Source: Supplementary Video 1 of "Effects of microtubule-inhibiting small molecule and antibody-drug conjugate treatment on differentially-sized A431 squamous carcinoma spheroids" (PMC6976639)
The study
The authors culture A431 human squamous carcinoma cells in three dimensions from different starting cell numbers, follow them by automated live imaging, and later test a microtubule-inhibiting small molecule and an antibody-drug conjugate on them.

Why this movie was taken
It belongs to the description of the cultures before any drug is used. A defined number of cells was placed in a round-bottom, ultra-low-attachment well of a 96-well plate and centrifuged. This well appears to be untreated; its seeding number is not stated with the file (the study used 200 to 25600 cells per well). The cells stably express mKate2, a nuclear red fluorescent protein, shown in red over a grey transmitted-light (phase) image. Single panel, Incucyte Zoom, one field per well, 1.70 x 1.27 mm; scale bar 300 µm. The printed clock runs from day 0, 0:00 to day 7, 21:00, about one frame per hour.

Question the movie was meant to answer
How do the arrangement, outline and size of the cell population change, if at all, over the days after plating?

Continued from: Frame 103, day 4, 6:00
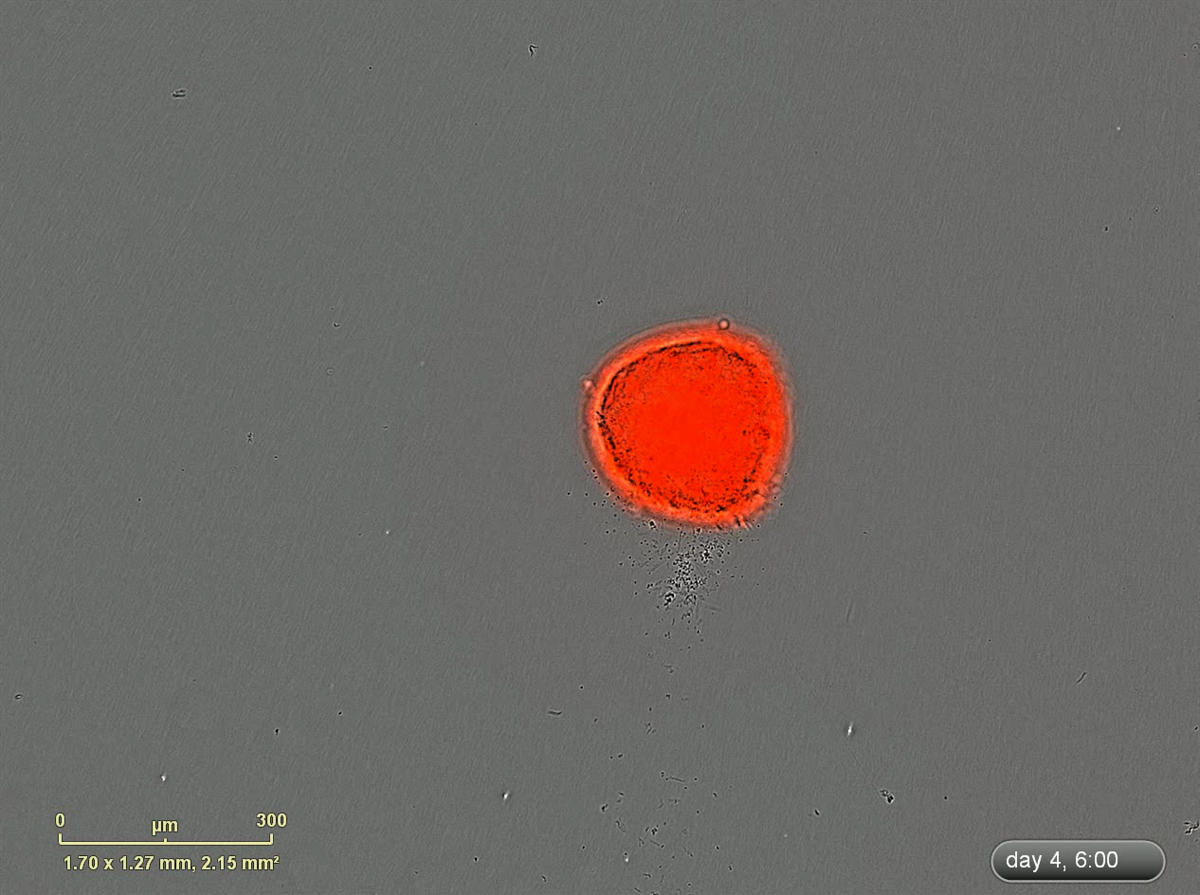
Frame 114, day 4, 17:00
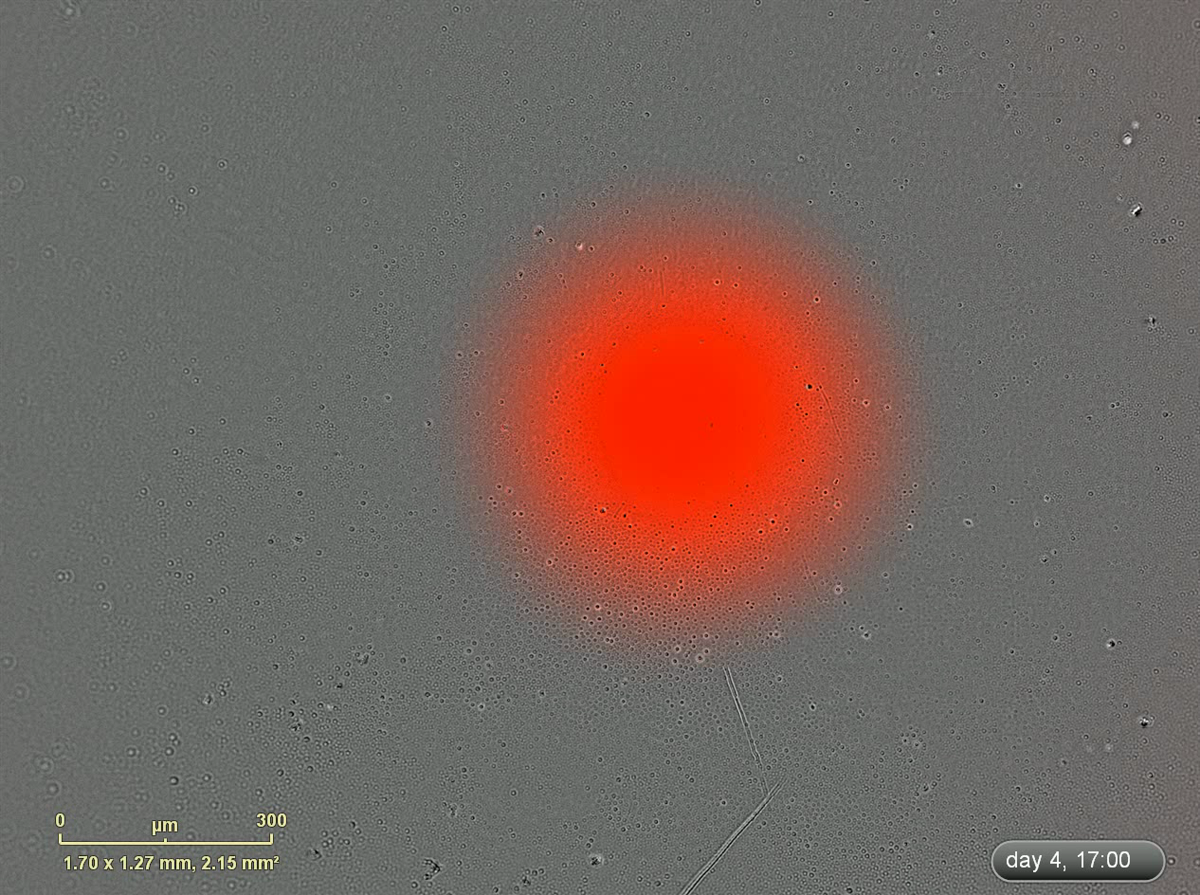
The A431 spheroid keeps growing and turning as one cohesive body, but the final frame cannot show its outline or size. Up to 16:00 its width rises in small, even steps from about 297 to 316 µm, which amounts to about 1.6-fold more volume per day if depth scales with width, so division still exceeds loss. mKate2 fills the disc, and the rim stays continuous.

The spin does not simply continue; it stalls and then rocks. Rim bodies and corners turn about 45° in the same direction as before until 10:00, hold still for about two hours, swing back by about 25° by 13:00, and then alternate by roughly 15–25° each hour. This rocking with intact corners suits small pushes from the medium or plate acting on a loosely held, stiff body better than steady crawling. The debris pile stays on the same side while the surface passes it, so most of it probably rests on the well floor.

At 17:00 the broad mKate2 haze, about 650 µm wide, is focus loss, with scratches and specks of another surface, probably the plate's plastic, now sharp. It is not spreading, and the specks are not evidence of shed cells.

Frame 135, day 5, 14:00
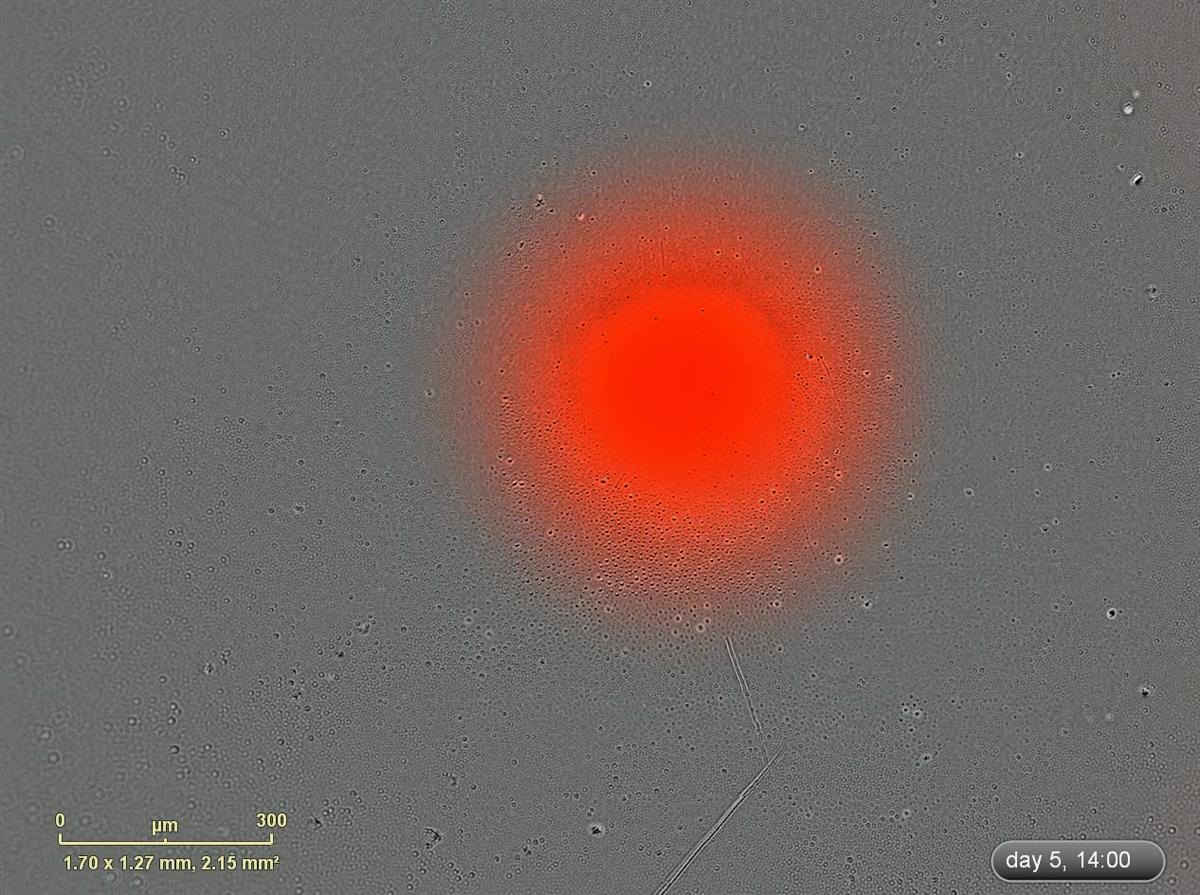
The A431 spheroid keeps enlarging as one closed body. Wherever its rim is in focus, its width rises gradually from about 325 µm at day 4, 20:00 to roughly 350 µm at day 5, 10:00 and 365 µm at 13:00. If its height scales with width, that is about 1.4-fold more volume in 17 hours, or 1.6-fold per day, so relative growth is slower than the daily doubling of days 1–3. Surface loss and a rising resting fraction could both contribute; mKate2 still fills the disc, but this near-saturated projection cannot exclude a stressed core.

The spheroid keeps rocking about its centre. A corner and a clump of rim bodies turn together by about 15–30° one way from 20:00 to 0:00, swing back by roughly 55° by 3:00, and then shift by about 20–40° in either direction up to 13:00. The repeated reversals again suit irregular pushes from flow or plate movement.

Clear bodies gather along one flank and at a blunt corner, away from the settled debris, and are more prominent by 10:00. They are probably blebbing or extruded surface cells, although captured debris is possible.

The final haze is focus loss again, so size at 14:00 is unknown.

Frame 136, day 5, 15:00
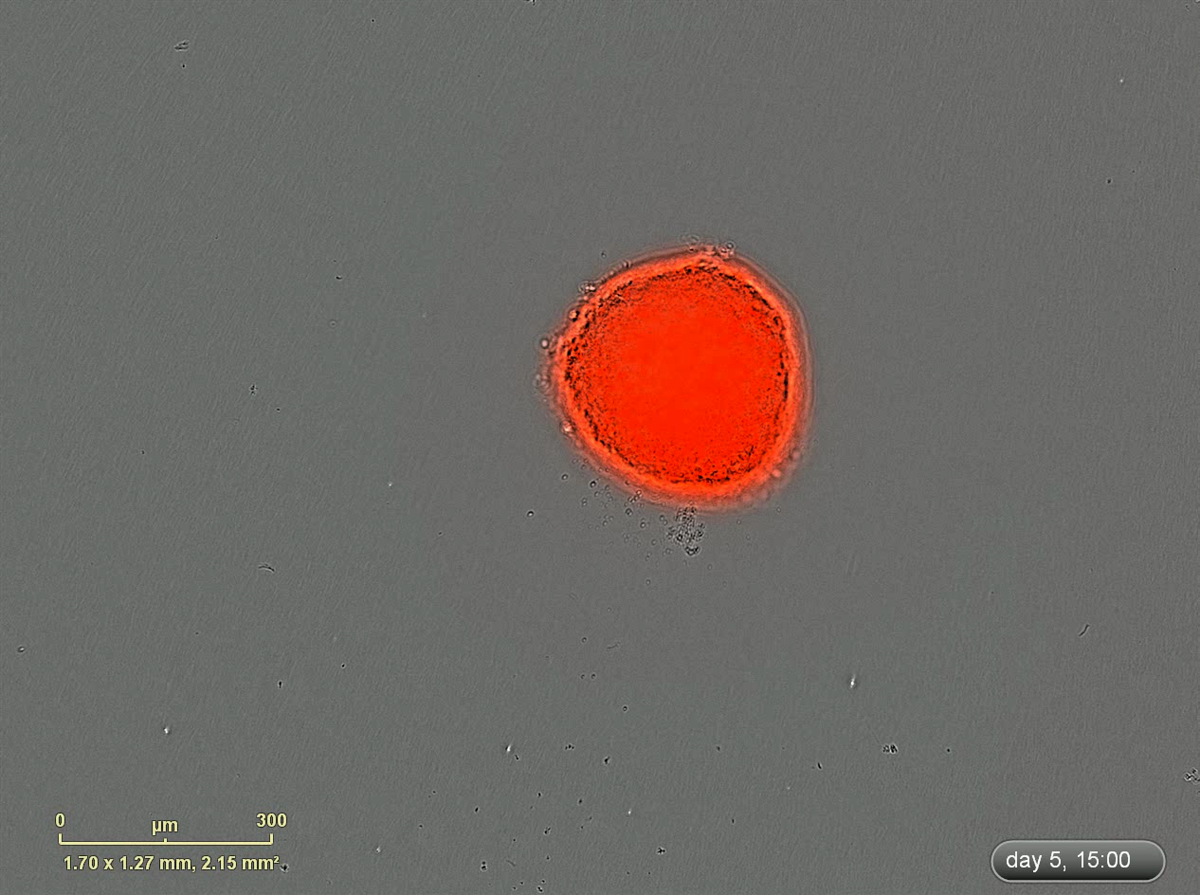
The A431 spheroid is still one closed, cohesive body. Its sharp rim is back within an hour, with no dispersed cells around it, which confirms that the wide mKate2 haze at 14:00 was focus loss and not spreading or shedding. Its width is about 365 µm, the same as in the last sharp view at 13:00. One or two hours are too short to measure growth, but nothing points to loss of mass, so division probably still matches or outpaces it.

mKate2 fills the disc, so most of the mass appears to keep labelled nuclei, though the projection still cannot exclude a resting or dying core. The outline remains a rounded polygon, and small clear bodies cluster mainly along one flank and at a blunt corner. They are probably extruded or blebbing surface cells, some perhaps captured debris. The granule pile stays on its usual side just outside the rim, supporting its reading as mostly settled material. Rotation cannot be judged across the blurred frame itself, but between the sharp views at 13:00 and 15:00 the outline and rim texture turn together by about 17–20°.

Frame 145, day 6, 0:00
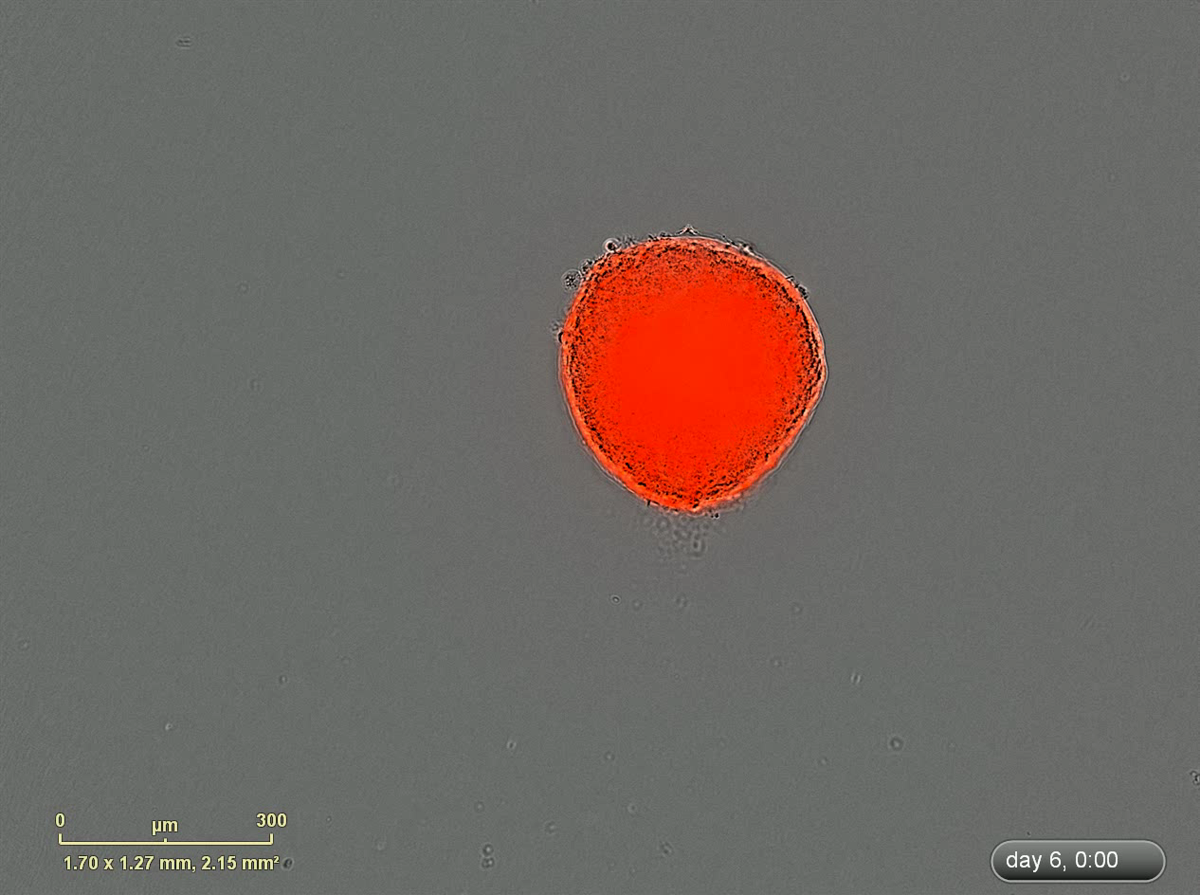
The A431 spheroid is spinning again as one body while it grows slowly. Rim bodies and corners turn together by about 70° clockwise between 15:00 and 23:00, in uneven steps that include one small swing back, while the centre moves little. In the last hour they turn the other way by about 20–25°. The turning noted since day 1 had therefore not ended, and it still reverses; medium flow, handling or coordinated crawling remain possible drivers, though reversal favours irregular outside pushes. Once this turn is allowed for, the outline at 23:00 matches that at 15:00, so the blunt corners travelled with the tissue and needed little local remodelling.

The sharp rim widens from about 365 to 378 µm, so division probably still exceeds surface loss, though focus limits precision. mKate2 fills the disc, without resolving the core. Small bodies still stud the turning surface, probably extruded cells or captured debris.

The granule pile stays put and sharpens when the rim blurs, evidence that most of it lies below the equator, probably on the well floor.

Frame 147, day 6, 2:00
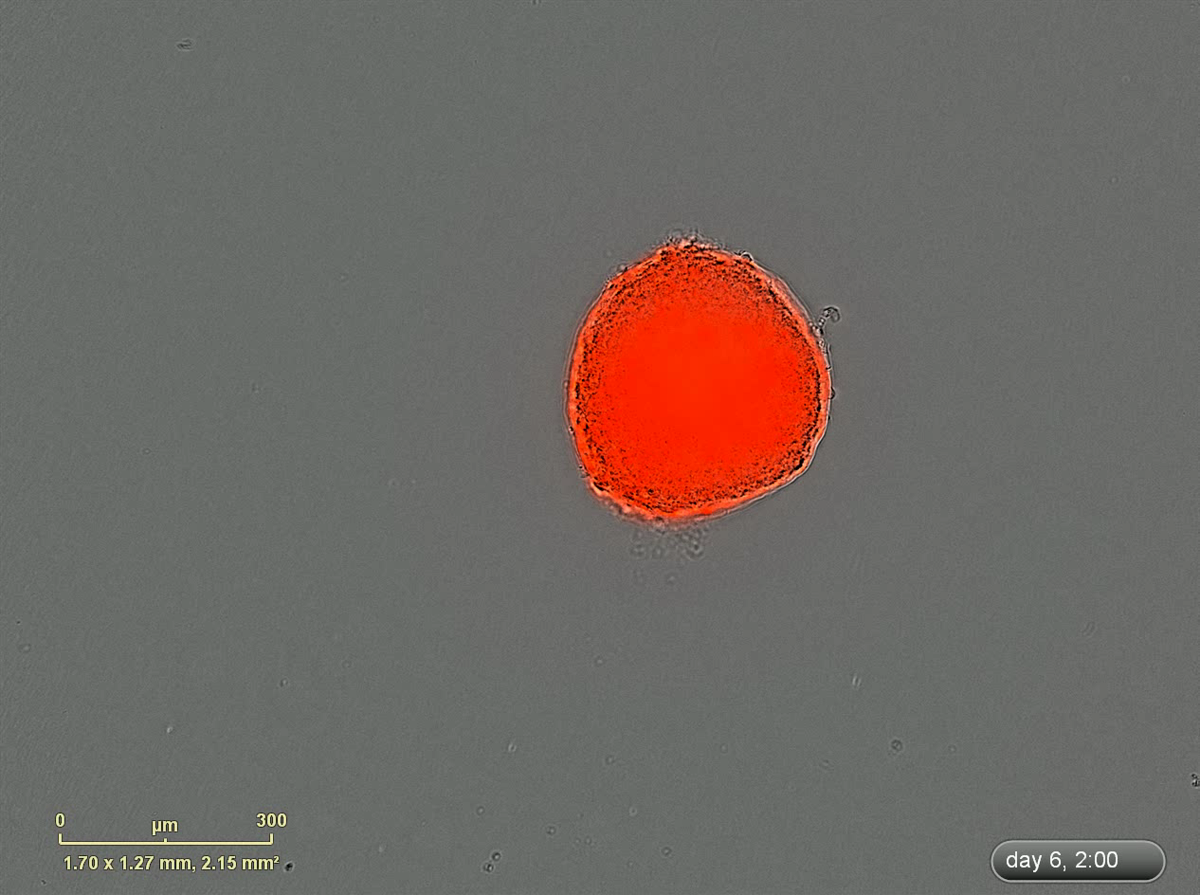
The A431 spheroid turns again as one body, with no measurable growth. Two blunt corners and several clusters of rim bodies all move the same way by about 35–40° in two hours, while the centre shifts by only around 20 µm relative to the plate. This undoes and exceeds the swing of about 20–25° in the opposite direction during the hour before, at a pace of about 20° an hour that is ordinary for this spheroid. Because the corners keep their spacing as they travel, they are probably semi-permanent features of a stiff, cohesive tissue. The corner seen facing the debris at 0:00 has now moved past it, carried round by the turn. The driver remains unknown: medium flow, plate movement or coordinated crawling, with the quick change of direction favouring the first two.

Width holds near 370–400 µm, and mKate2 still fills the disc. One small body without visible mKate2 now projects about 30 µm on a thin tether; it may be an extruded, dying cell or captured debris, and rotation alone could have brought it into profile. The debris pile stays put. The haze at 1:00 is focus loss.

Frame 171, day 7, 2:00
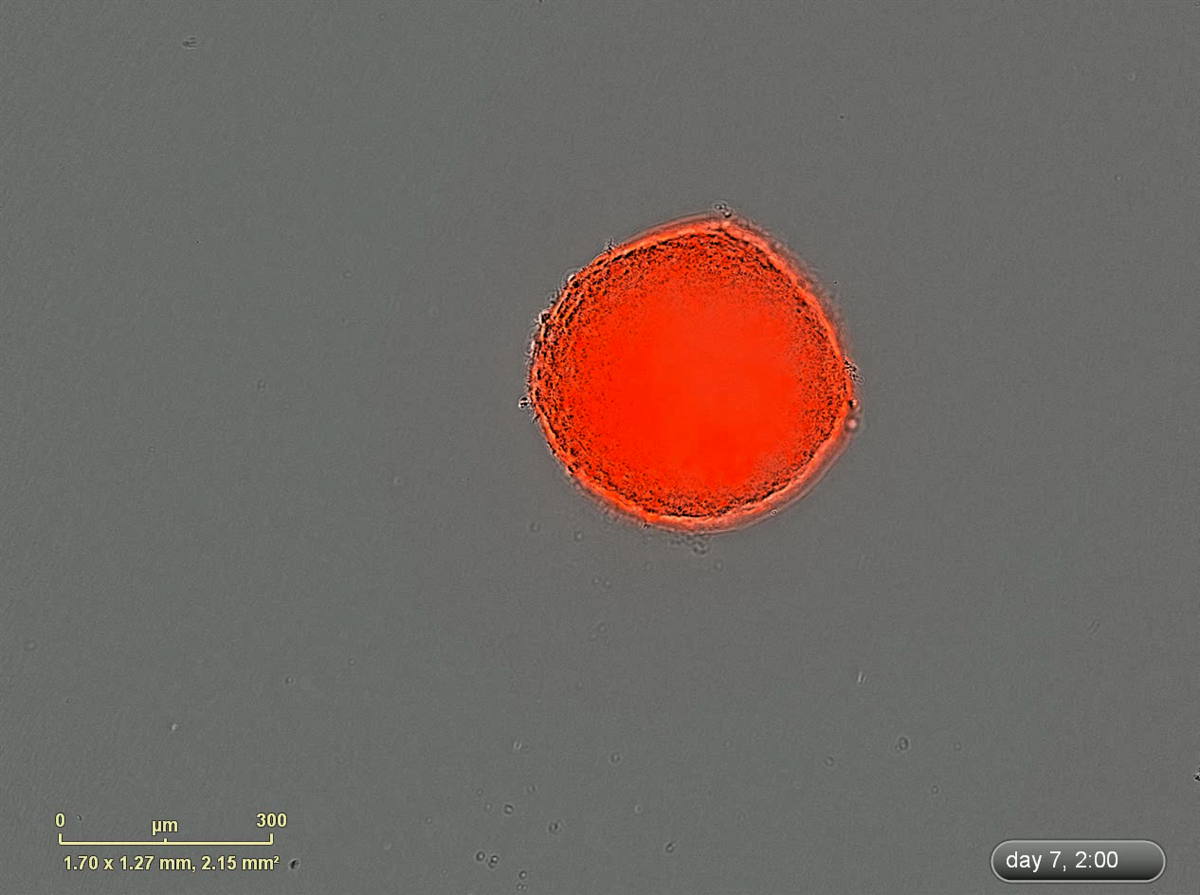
The A431 spheroid is still growing, and most cells have probably not stopped dividing. Its mean diameter rises from about 382 to 443 µm in a day, enlarging projected area roughly 1.35-fold. If depth scales with width, volume rises about 1.5- to 1.6-fold: less than the doublings of days 1–3, but no lower than on days 5–6. Growth is not even. Some 20 µm of widening appears between 12:00 and 15:00, as a lopsided outline first elongates and then, by 17:00, becomes broader and rounder and its landmarks are lost, so a tilt showing a different face probably exaggerates the gain.

Spinning is intermittent. The corners rock within about 30° until 13:00, swing about 40° one way by 14:00, are lost during the probable tilt, turn roughly 45° the other way between 17:00 and 20:00, and then nearly hold until 2:00. Stop-and-go turning suits occasional flow or handling, though crawling remains possible.

mKate2 still fills the disc but is no longer even: from about 17:00 one side is slightly dimmer, and this pattern turns with the spheroid, so it belongs to the tissue. It could mark an off-centre zone with fewer healthy labelled nuclei, or a thinner region seen after the tilt. A resting core is plausible, since A431 spheroids about 460 µm across in other work held roughly a third quiescent cells [PMC2002214].

The tethered body no longer projects by 6:00, while other small bodies, probably shed cells or debris, stud the rim.

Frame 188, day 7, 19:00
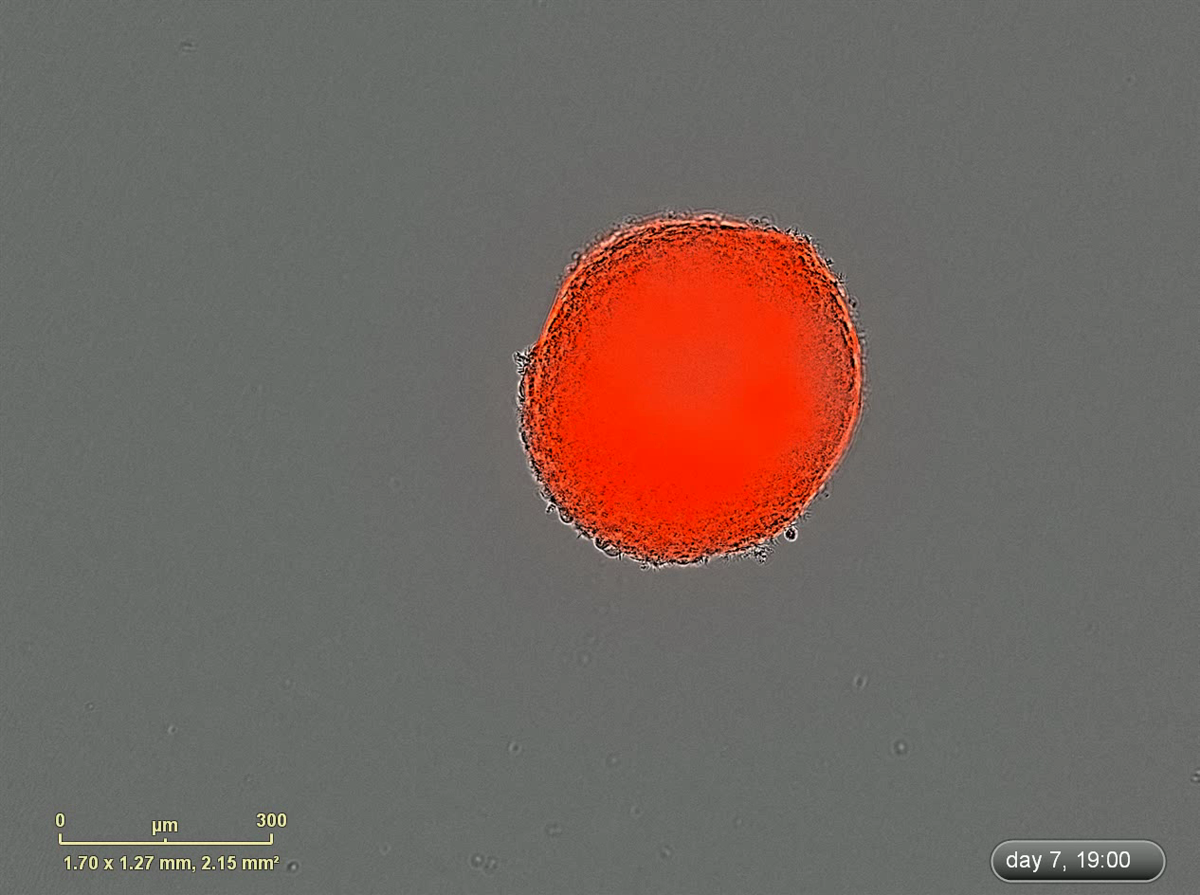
The A431 spheroid keeps growing: its mean diameter rises steadily from about 443 to 485 µm in 17 hours, enlarging projected area roughly 1.2-fold. If depth scales with width, volume rises about 1.3-fold, or 1.5-fold per day. That is clearly below the early doubling but similar to days 5–7, so slowing seems to have happened mainly before day 6.

A change appears inside. mKate2 weakens in the middle of the disc, where overlay signal falls by nearly a tenth while the ring halfway out stays constant, so by 19:00 the centre is dimmer than its surroundings although tissue there should be thickest. Fewer healthy labelled nuclei in an undersupplied core would explain this; light absorbed in a deeper spheroid is an alternative. A much more densely seeded culture from the same study shows the same central dimming earlier and far more strongly.

The spheroid also reverses its spin again. Corners shift about 25–40° one way by 5:00; from 10:00 to 19:00 rim bodies turn the other way by about 60–80°, and the mKate2 pattern turns in the same two directions. Reversal suits irregular flow or handling better than persistent crawling.

Small bodies now stud most of the lower flank, probably shed cells or captured debris, although sharper focus also reveals them. The granule pile has not gone: granules reappear just outside the rim at 11:00 and 17:00, when focus drops toward the well floor.

